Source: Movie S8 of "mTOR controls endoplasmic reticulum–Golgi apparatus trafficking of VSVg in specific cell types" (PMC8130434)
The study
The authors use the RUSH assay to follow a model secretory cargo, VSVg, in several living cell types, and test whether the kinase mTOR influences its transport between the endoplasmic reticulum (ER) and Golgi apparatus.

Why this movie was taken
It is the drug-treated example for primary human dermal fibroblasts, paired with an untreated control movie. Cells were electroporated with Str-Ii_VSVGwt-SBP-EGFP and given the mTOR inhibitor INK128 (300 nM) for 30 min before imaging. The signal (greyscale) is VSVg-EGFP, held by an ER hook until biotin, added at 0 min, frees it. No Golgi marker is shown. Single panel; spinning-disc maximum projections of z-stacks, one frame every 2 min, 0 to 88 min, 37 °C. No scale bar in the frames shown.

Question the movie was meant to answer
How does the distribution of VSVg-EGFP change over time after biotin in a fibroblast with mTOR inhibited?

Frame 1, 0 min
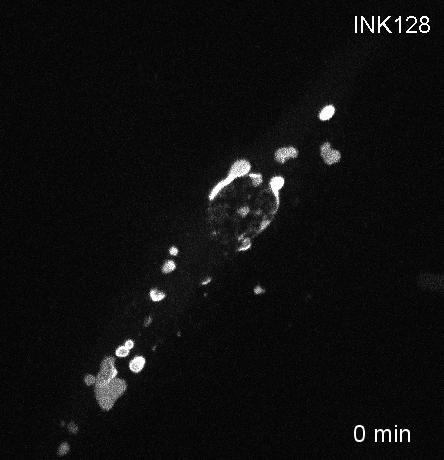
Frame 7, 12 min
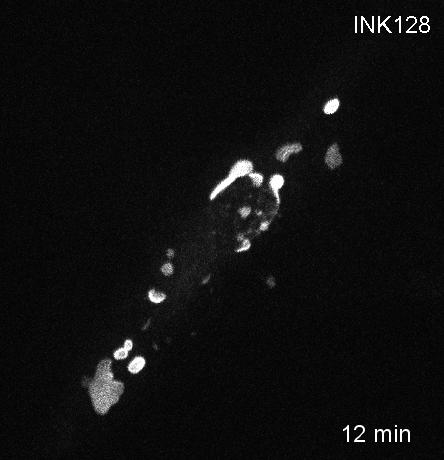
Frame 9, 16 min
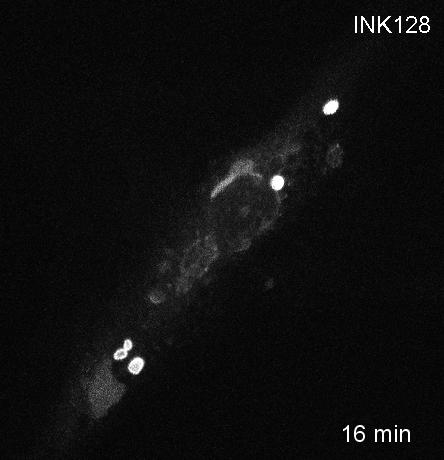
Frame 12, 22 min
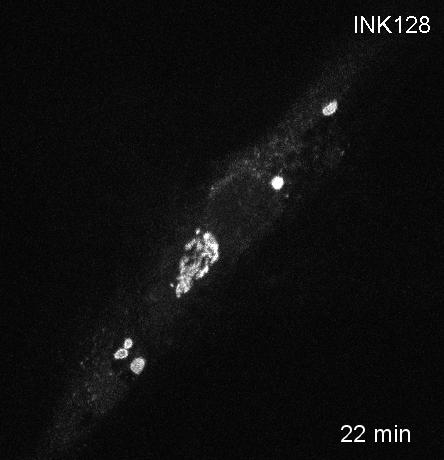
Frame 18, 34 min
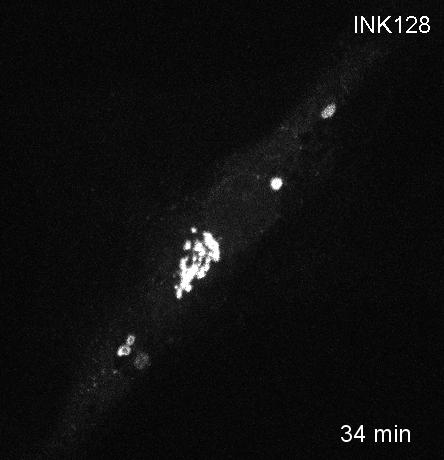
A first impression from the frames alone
RUSH hook and cargo may build a biotin-dissolvable organized ER. Frames: retained VSVg-EGFP lies in patches, rings and nuclear-envelope swellings instead of a fine network, and most of these lose their signal in a near-switch-like step at 14-16 min. Known: the invariant-chain hook exposes streptavidin to the cytosol, VSVg's C-terminal tail is also cytosolic, both proteins can form trimers, and streptavidin is tetrameric. Inference: the bonds could zip apposed ER membranes together from the cytosolic side, as in organized smooth ER, and biotin would unzip them once enough bonds are lost. If so, the assay perturbs ER architecture just before transport is measured, and could also serve as a reversible switch for ER stacking.

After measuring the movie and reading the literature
Pre-release cargo sits in big biotin-sensitive patches
In all three skin fibroblasts examined, before biotin frees it, much of the test cargo is packed into patches and nuclear-rim spots instead of an even fine network, and most of these empty at differing times after biotin; the pictures cannot show whether stacked membranes formed or came apart.

The tests that would decide the proposed mechanism are missing: no EM, ER marker, alternative hook, monomeric EGFP or biotin dose series exists in what I could view. What follows supports the structures, not stacked ER.

Fibroblasts holding VSVg-EGFP on its ER hook do not show only a fine ER network. At 0 min this cell carries large flat patches, rings, spheres and nuclear-rim swellings with about two thirds of the above-background signal. The untreated control and an shTSC1 fibroblast show the same kind of structure, so 3 of 3 fibroblasts, though in shTSC1 only 37-40% of signal is in bright pixels. Three of three movies of other cell types lack the large patches. The effect therefore does not require INK128; whether cell type, expression or electroporation explains it is untested.

After biotin the bright share falls from 68% at 10 min to 39% at 16 min while total signal falls about 7%: cargo is redistributed. This is not one switch. Fifteen structures begin to fall between 6 and 20 min and only 6 have their steepest step at 14-16 min. Once begun, 13 of 15 fall from 80% to 30% within 2-10 min, which does fit cooperative release; but saturation of excess streptavidin would also give a lag and a steep fall, and high hook expression is reported to lengthen the RUSH lag for that reason. Mask drift makes single onsets uncertain.

The reader's mechanism is plausible: cytosolic YFP stacks ER in YFP-Langerin cells, although calnexin stacks were not explained by GFP dimerization. The movie follows only cargo and cannot resolve stacks. Loss of cargo is not dissolution of a domain. By eye, two control patches leave faint ghosts and the main movie's largest patch keeps its outline at 16-20 min, but my automatic check of the ghosts failed. Dilated ER, aggregates and overexpression-driven stacks remain open; persistent rings could be lysosomal or autophagic.

The authors saw these bodies, called them unidentified, suggested ER packaging buds, and said they vanish before cargo reaches the Golgi. Their no-biotin fixed cells keep patches in all three fields shown, supporting biotin dependence. A few bodies outlast Golgi filling in 2 of 2 movies checked, a modest correction.

Verdict: real, repeated structures already noted in the paper; the switch is overstated; the biotin-dissolvable stacked ER is an untested hypothesis, about 15% likely. Nothing important is left as new.

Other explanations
1) OSER zippered by streptavidin-SBP and dissolved by biotin (first reader), about 0.15. For: nuclear-rim swellings, biotin dependence, 13 of 15 structures fall steeply once begun. Against/undecided: onsets spread 6-20 min, persistent bodies, possible ghosts, same plasmid gives no patches in 3 of 3 other-cell-type movies (expression not matched).
2) Stacked ER from general overexpression or weakly dimerizing EGFP, cargo merely leaving on biotin, about 0.2. For: possible ghosts. Against: no EM; GFP dimerization was not the cause for calnexin OSER.
3) Dilated ER or cargo/hook aggregates, about 0.3. For: homogeneous large patches, rounded bodies. Against: no test; thin nuclear-rim extensions fit less well.
4) Large ER packaging buds (authors), about 0.1. Against: nuclear-rim swellings.
5) Autophagosomes/lysosomes, about 0.1 overall, likelier for persistent rings and spheres. Against: most patches empty on biotin. mTOR inhibition not needed.
6) Something else, or artefact (display, focus, bleaching; <0.03), together about 0.15. Against artefact: signal conserved, 3 of 3 fibroblast movies and fixed cells.

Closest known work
Nearest: PMC8130434 (opened, source): same structures, same biotin loss, a different guess. Left as new: only per-structure timing and the persistence of a few bodies, both small.
Nearest for the mechanism: PMC3618057 (opened, passages): cytosol-facing YFP on Langerin makes OSER-like stacks, immobile by FRAP; monomerizing YFP restores traffic in most cells. Same idea of cytosolic bonds zipping membranes; differs in bond and in no acute chemical release. 
PMC2737311 (opened, passages): calnexin OSER, cryo-EM tethers, GFP dimerization judged not the cause.
PMC12708715 (opened, passages): high hook/cargo expression lengthens the RUSH lag; no patches in passages read.
PMC8524724 (opened, passages): TANGO1/RUSH by McCaughey et al.; not confirmed to be the cited reference 33, no such patches in passages read.
PMC7804115, PMC8430881, PMC10735356 (search abstracts only): OSER/ER aggregation by ER membrane proteins.
No hit in the searches reports biotin-reversible OSER; searches cover only titles and abstracts of open papers.

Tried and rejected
Global bleaching/focus step: rejected, total within about 7% across the drop. Drug as cause: rejected, patches in untreated and shTSC1 cells. One synchronous switch: rejected, 6-20 min spread in 15 structures, 6-14 min in 16 control structures. Inward biotin wave: no support, rho -0.33, p=0.22. Ghost segmentation failed by jumping to neighbouring bright bodies, so ghosts rest on viewing. The local-search tracker was captured by Golgi signal near the Golgi; elsewhere it also gives staggered onsets (about 4-20 min) but differs for single bodies, e.g. (327,111), 20 against 12 min. shTSC1 frame 11 has a background jump (14.3 against about 7.5) and was ignored.

